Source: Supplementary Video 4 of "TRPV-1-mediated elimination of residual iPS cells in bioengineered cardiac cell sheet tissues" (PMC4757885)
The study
The authors make cardiac cell sheets from human induced pluripotent stem (iPS) cells. They test how raised culture temperature and chemical agonists of the heat-sensitive channel TRPV-1 affect undifferentiated iPS cells and the heart cells derived from them, with the safety of grafts in mind.

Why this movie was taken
It belongs to a set of four comparing iPS cell-derived cardiomyocytes kept at 37 °C or 42 °C for 1 or 2 days. This one shows cells after 2 days at 42 °C; the matching control is 2 days at 37 °C. It is a single-panel greyscale transmitted-light view that looks like phase contrast, with no fluorescent marker. Original magnification is ×10. No scale bar, clock or label is printed, and the frame interval and the temperature during filming are not stated. The related experiments used drug-purified cardiomyocytes, probably the same here, but the caption does not say so. No individual cell type or structure is labelled in the frames.

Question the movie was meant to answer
What are the condition and activity of the cardiomyocytes after 2 days at 42 °C?

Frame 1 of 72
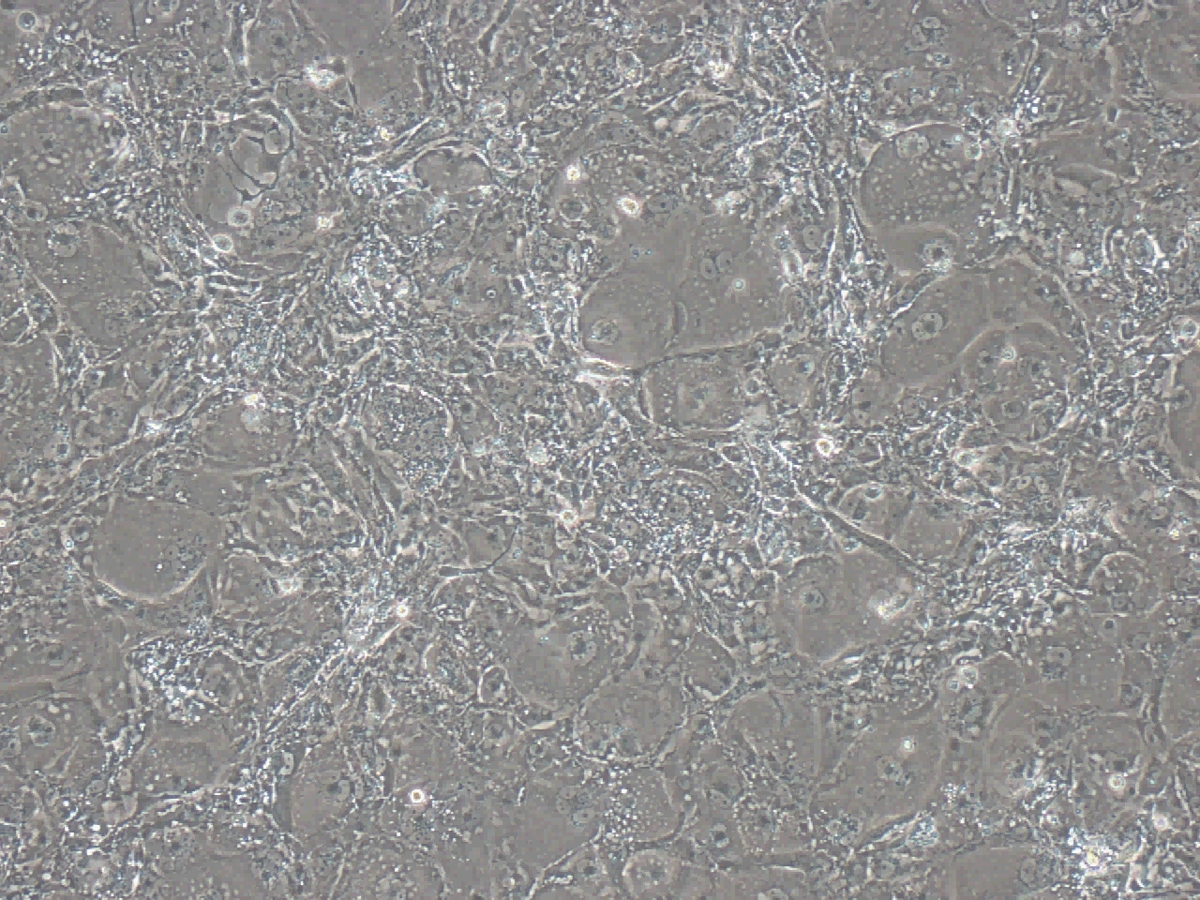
This culture is a crowded, attached layer of human iPS cell-derived heart cells, and after two days at 42 °C most of it is still spread on the dish. Broad, thin cells keep clear outlines and round nuclei with distinct nucleoli, while narrower, phase-bright strands and granular material run between them. The strands are probably thicker, contractile cardiomyocytes, but without a marker the flat cells could be either spread cardiomyocytes or remaining non-cardiac cells.

In such cardiomyocytes, spontaneous depolarization normally opens L-type calcium channels. The entering calcium triggers more release from the sarcoplasmic reticulum, sarcomeres shorten, and gap junctions pass the excitation to neighbours, so connected areas beat together. Sustained heat challenges this machinery by unfolding proteins, stressing mitochondria and altering channel kinetics; 42 °C is also close to the activation threshold reported for TRPV-1, a calcium-permeable channel. The movie asks whether the cells remain alive and can still beat after that load.

Only scattered small, rounded, bright bodies suggest detached or dying cells, so widespread detachment has not occurred. The abundant granules may be vesicles, lipid or debris, and need the 37 °C control before being blamed on heat. One still frame cannot show beating.

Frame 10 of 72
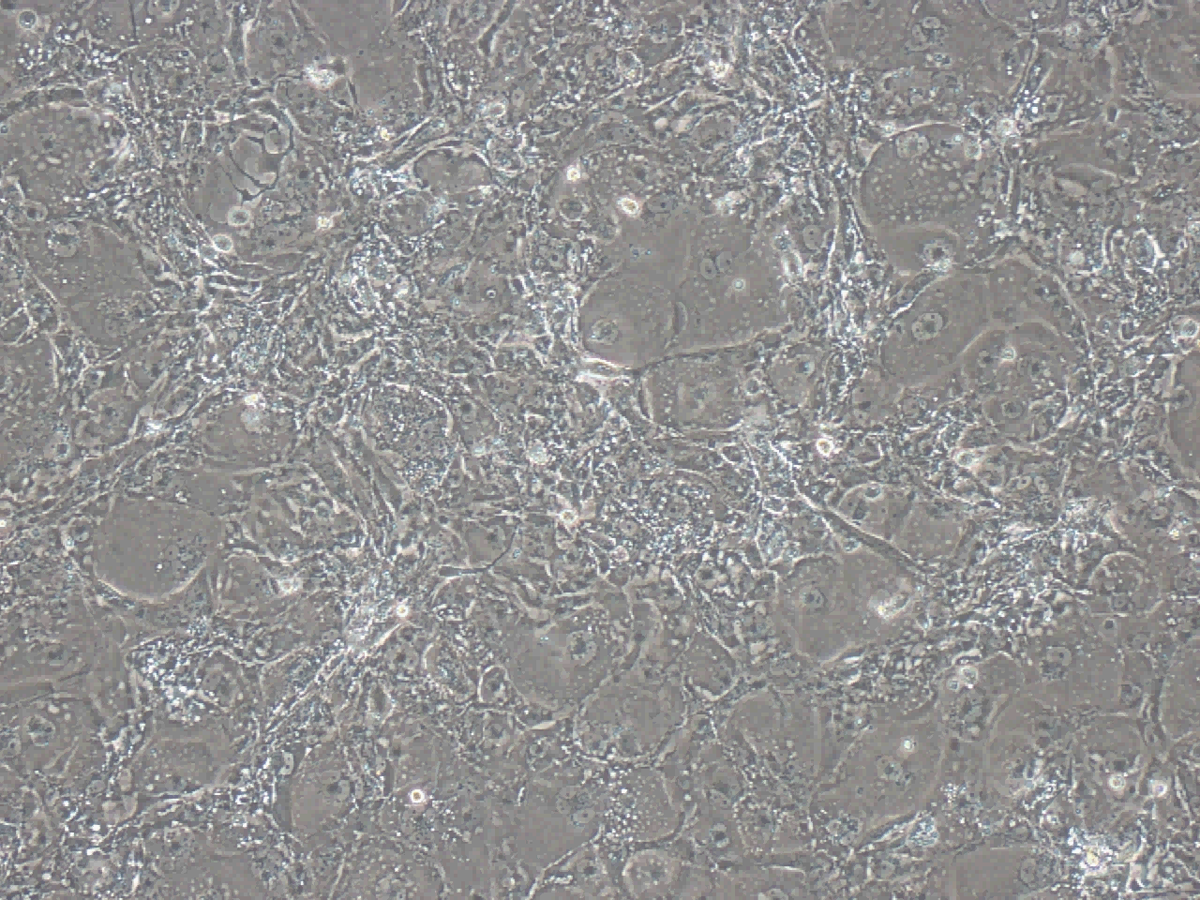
The attached heart cells are at rest over this interval. The strands, the borders of the spread cells and their nuclei keep the same positions, with none of the shortening and recoil expected when calcium-activated sarcomeres pull on neighbours. This could be a pause between beats, contraction too weak to resolve at this magnification, or loss of beating after the heat. With the frame interval unknown, these cannot yet be separated.

The clearest movement is a small, rounded, bright body beside a dense bright cluster, which slides steadily in one direction past stationary cells. It does not spring back and nothing around it deforms. Several fainter, out-of-focus bodies far from it, including one beside the broad flat cell in the middle of the layer, creep the same way. Loose material is therefore probably being carried together by slow flow in the medium above the cells, not pulled by beating. The bodies may be dying cells or fragments shed from the layer, but no release was seen. The layer itself stays attached, which fits survival of many cells without proving their viability.

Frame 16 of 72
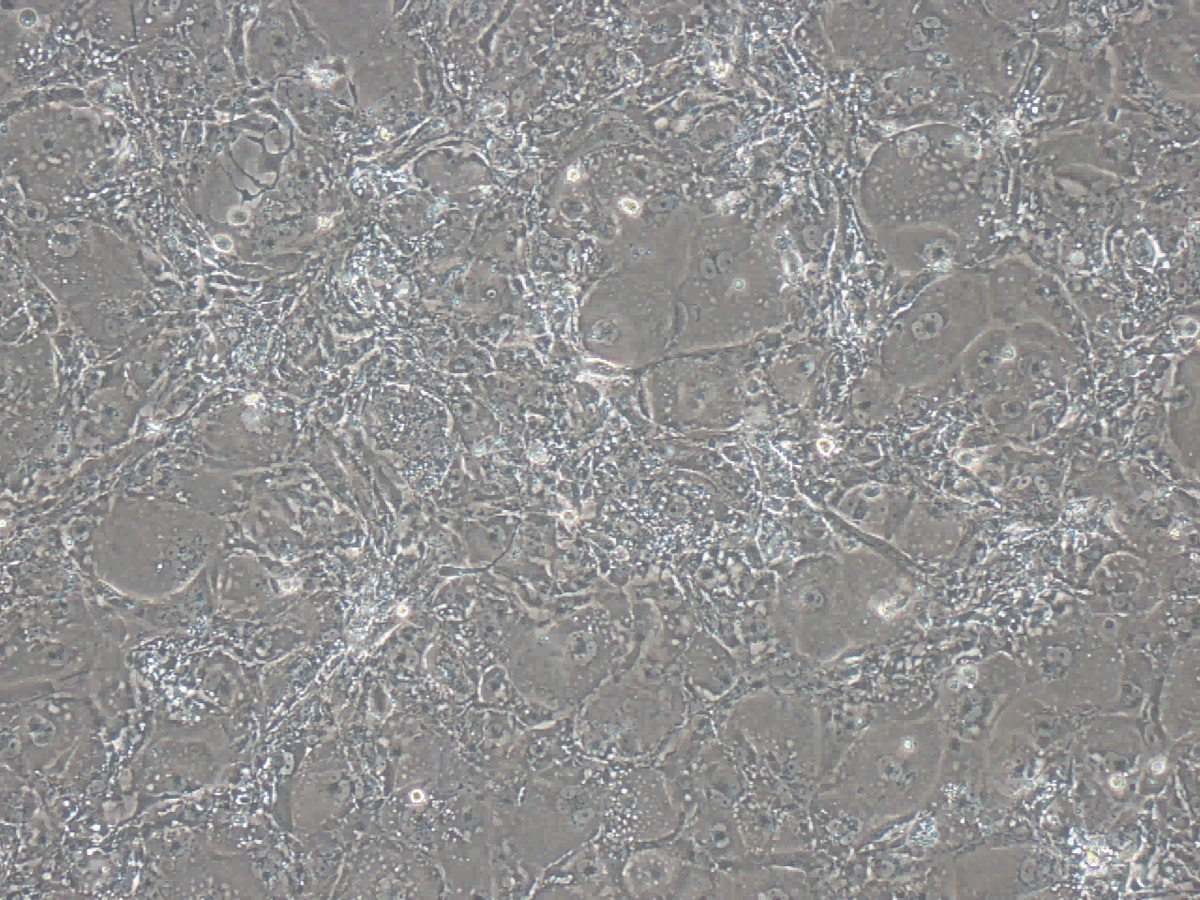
The attached heart cells again show no resolvable contraction. The long strand linking the granular areas keeps its length and angle, and the spread cells beside it hold their borders and nuclei still. Even a weak beat passed along through cell junctions should tug briefly on such neighbours, so this longer quiet stretch adds some weight to slow, very weak or absent beating. Without the frame interval, a pause between beats is still possible.

The rounded body near the dense cluster keeps moving the same way in small, even steps with no rebound, while a similar bright body right next to it stays put. That supports passive drift of loose material over the layer rather than pulling by cardiomyocytes; the stationary neighbour is probably still attached or caught. No attached cell visibly rounds up, blebs or detaches, so the drift does not show new cell death. Quiet cells are not necessarily dead: heat could impair pacemaking, calcium cycling or energy supply while adhesion persists, but this view cannot tell which.

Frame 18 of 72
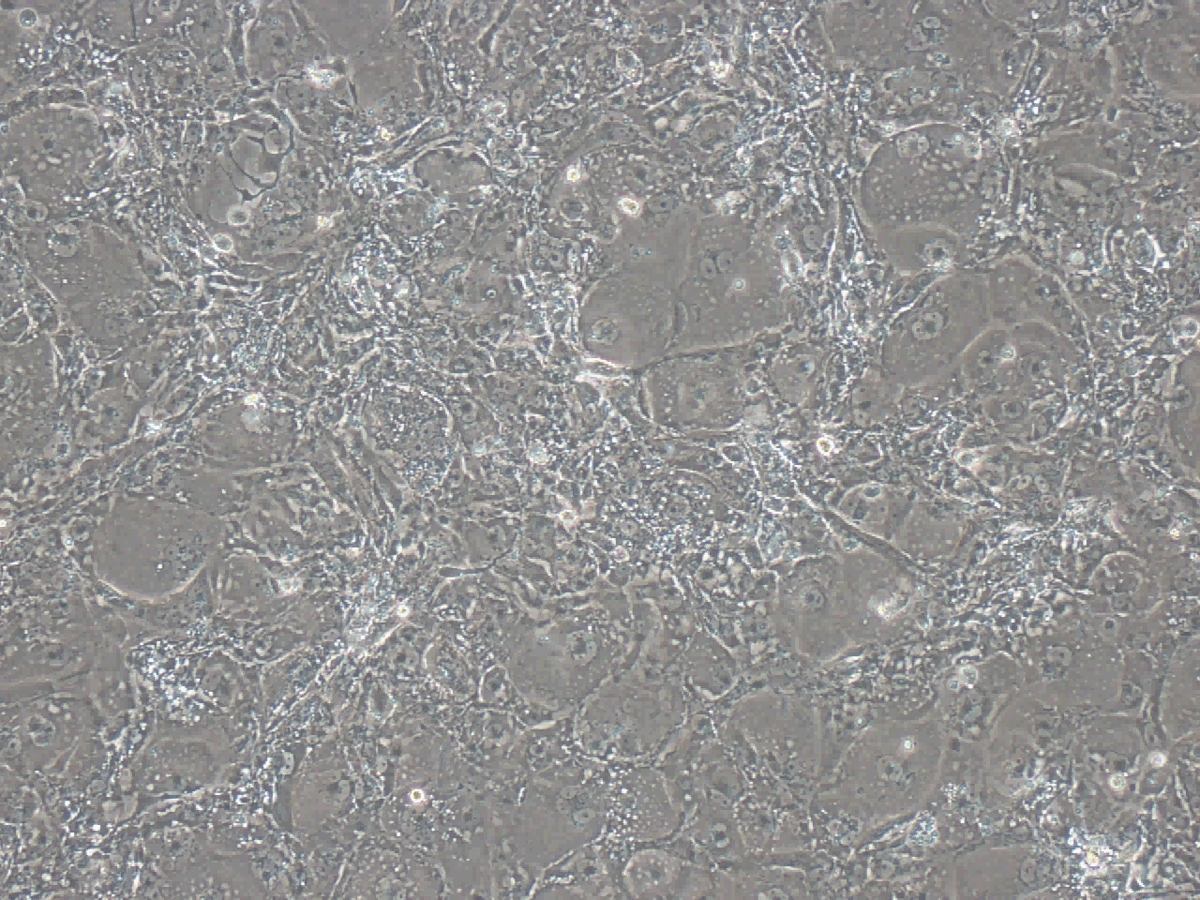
The heart cells begin to contract at frame 18, after seventeen quiet frames. Several granular, strand-rich patches far apart in the layer start to shift within the same single frame, each in its own direction, while the broad flat cells between them hold still. Local pulls of different direction cannot come from a drift of the whole view, so some sarcomeres are probably being activated by a calcium rise. The near-simultaneous start suggests that excitation is already spreading between coupled cells, though no reporter shows calcium or voltage here.

The clearest pull is in a granular band beside a broad, nucleated flat cell. The band moves toward that cell by a small fraction of the width of its nucleus. The long strand hardly moves, as it lies outside the most active patches, so it is a poor place to look for a beat.

The loose rounded body near the dense cluster simply continues its drift, unaffected by the pull. No attached cell swells, blebs or rounds up. At least part of this layer can still shorten after two days at 42 °C.

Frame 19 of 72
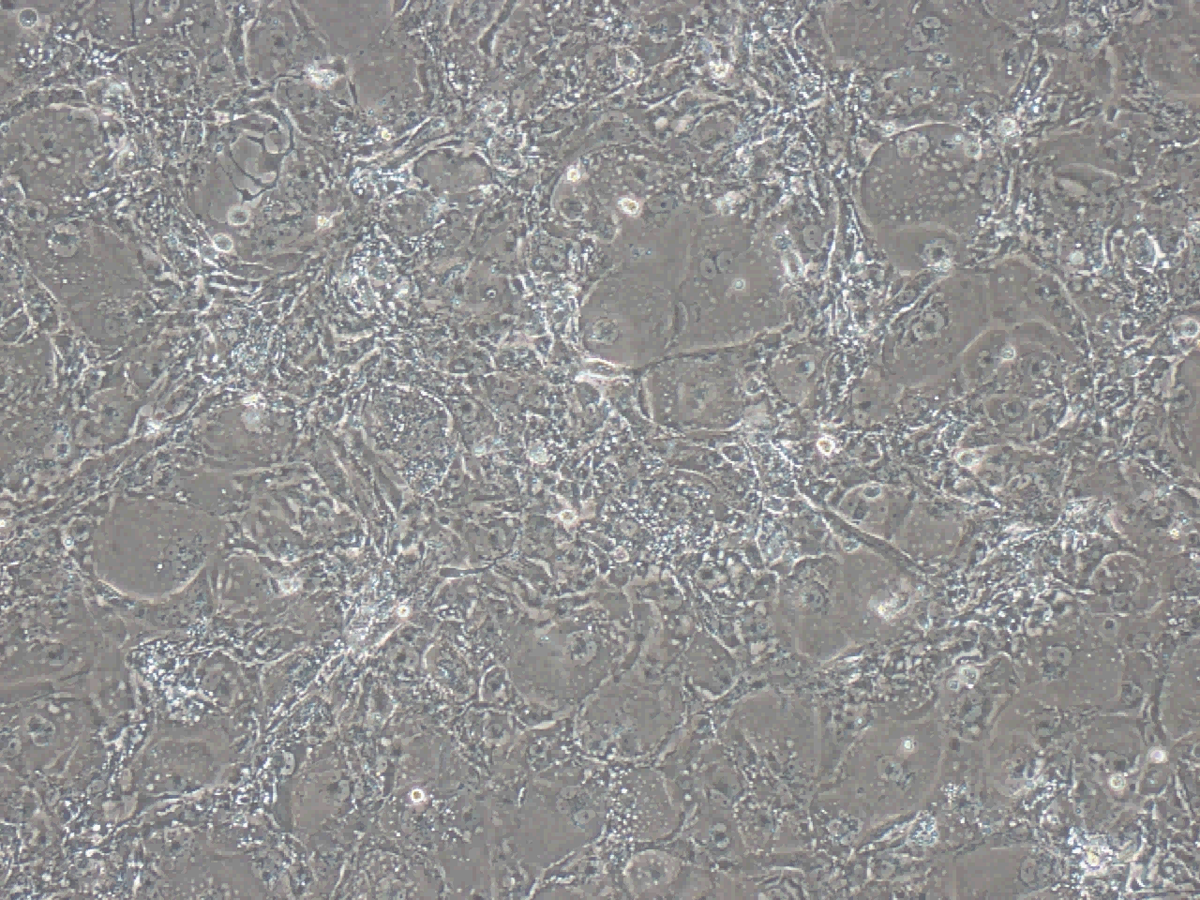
The heart cell layer reaches the peak of a contraction. Granular and strand-rich patches across the field are now at their farthest from rest, pulled in several different directions, as expected when separate groups of sarcomeres shorten together and tug on what lies beside them. The changed fine detail around some nuclei is part of this movement.

Beside one broad, nucleated cell, the granular band is drawn toward that cell's nucleus, the nucleus follows less, and the far border barely moves. The cell's near side therefore shortens by roughly 5%, which makes this flat cell, or tissue overlying it, probably contractile. The beat is small: the largest local shift is under a tenth of a nucleus's width, and only about a tenth of the field moves clearly. Other broad cells and the long strand stay almost still, so they are weakly coupled, stiffly anchored or not contracting.

The loose body takes another ordinary step along its drift. No attached cell rounds up or blebs, so cell shape is kept while the layer pulls.

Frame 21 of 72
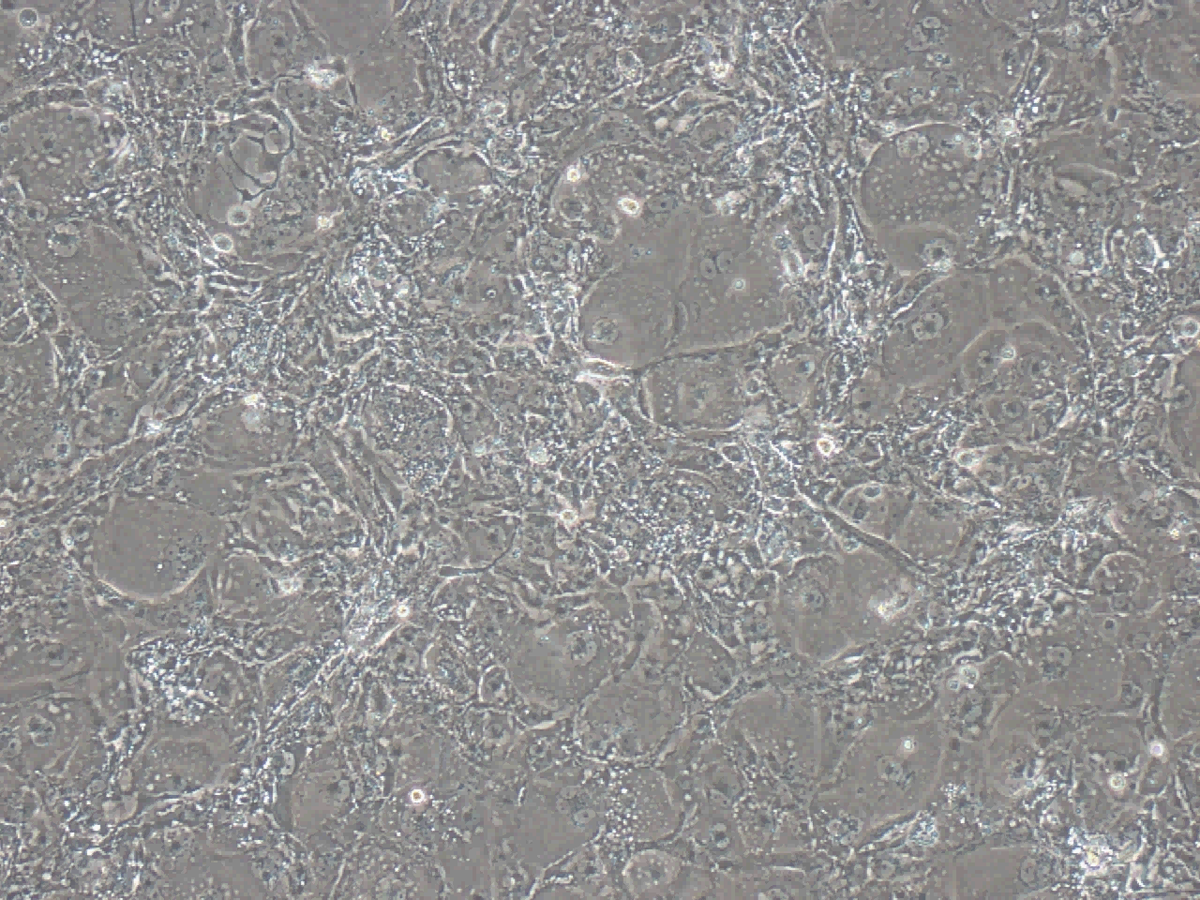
The heart cells relax. The granular, strand-rich patches that had been pulled aside slide most of the way back to their starting places over these two frames, including the band beside the broad nucleated cell. This rebound fits calcium leaving the cytosol, sarcomeres letting go and stretched neighbours recoiling. One contraction, from first pull to nearly full relaxation, therefore takes about four frames. The return to the same positions shows elastic tissue that is still anchored, not a lasting deformation.

The broad flat cells that took no part keep their borders and nuclei in place, and the long strand again barely moves.

The loose body near the dense cluster creeps farther along its course without following the recoil, so it is probably riding in the medium above the cells. No attached cell blebs, swells or lifts off. A single beat shows that the layer can contract, but not yet whether it has a rhythm.

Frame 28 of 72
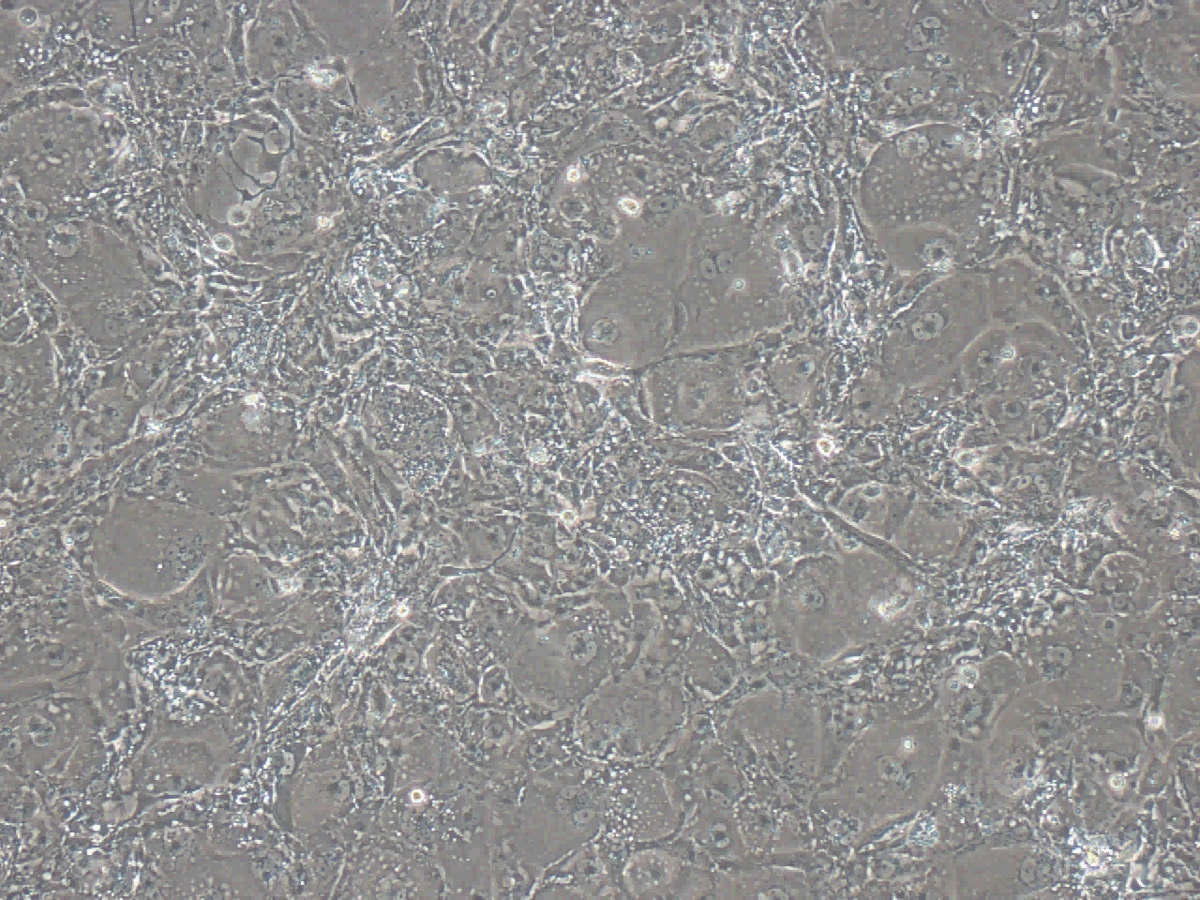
The heart cells settle fully from their beat and then rest. The last small part of the recoil finishes in the first few frames, and after that the granular patches, the long strand and the neighbouring nuclei and borders hold their positions. Such a pause is the normal diastolic phase of a beating layer: the membrane slowly depolarizes again while calcium is returned to its stores. Its length sets the beat rate, so the next contraction is needed to judge it.

The loose rounded body near the dense cluster keeps advancing in small steps alongside a narrow strand, while its close neighbour and that strand stay still. Passive drift remains the better reading. Because the frame interval is unknown, a rounded cell crawling along the strand is also possible, but it shows no visible protrusion or shape change.

No attached cell blebs, retracts or lifts off, so the layer keeps its adhesion through contraction and rest.

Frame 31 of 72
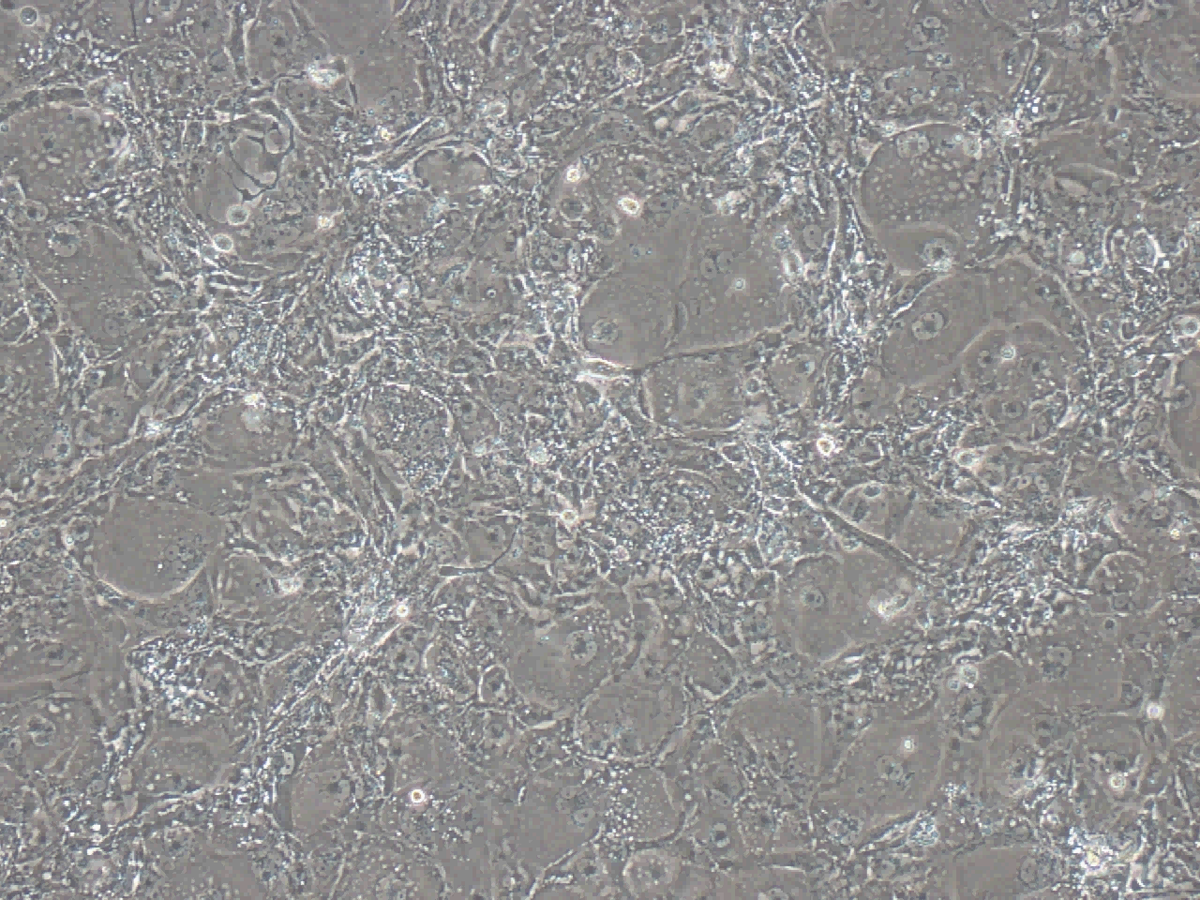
The attached heart cells remain at rest between beats. The granular patches that shortened earlier, the long strand and the nuclei of the flat cells keep their spacing, so no excitation is reaching the contractile machinery in these three frames. A brief interval like this only lengthens the pause since the last contraction.

The loose rounded body near the dense cluster keeps advancing in small one-way steps along the narrow strand, while the strand and other bright bodies stay fixed. It did not wobble when the layer beat, so it is probably not touching the contracting cells, and passive drift remains the likely cause.

No attached cell blebs, retracts or detaches. Whether calcium is cycling weakly during the pause cannot be seen without a reporter.

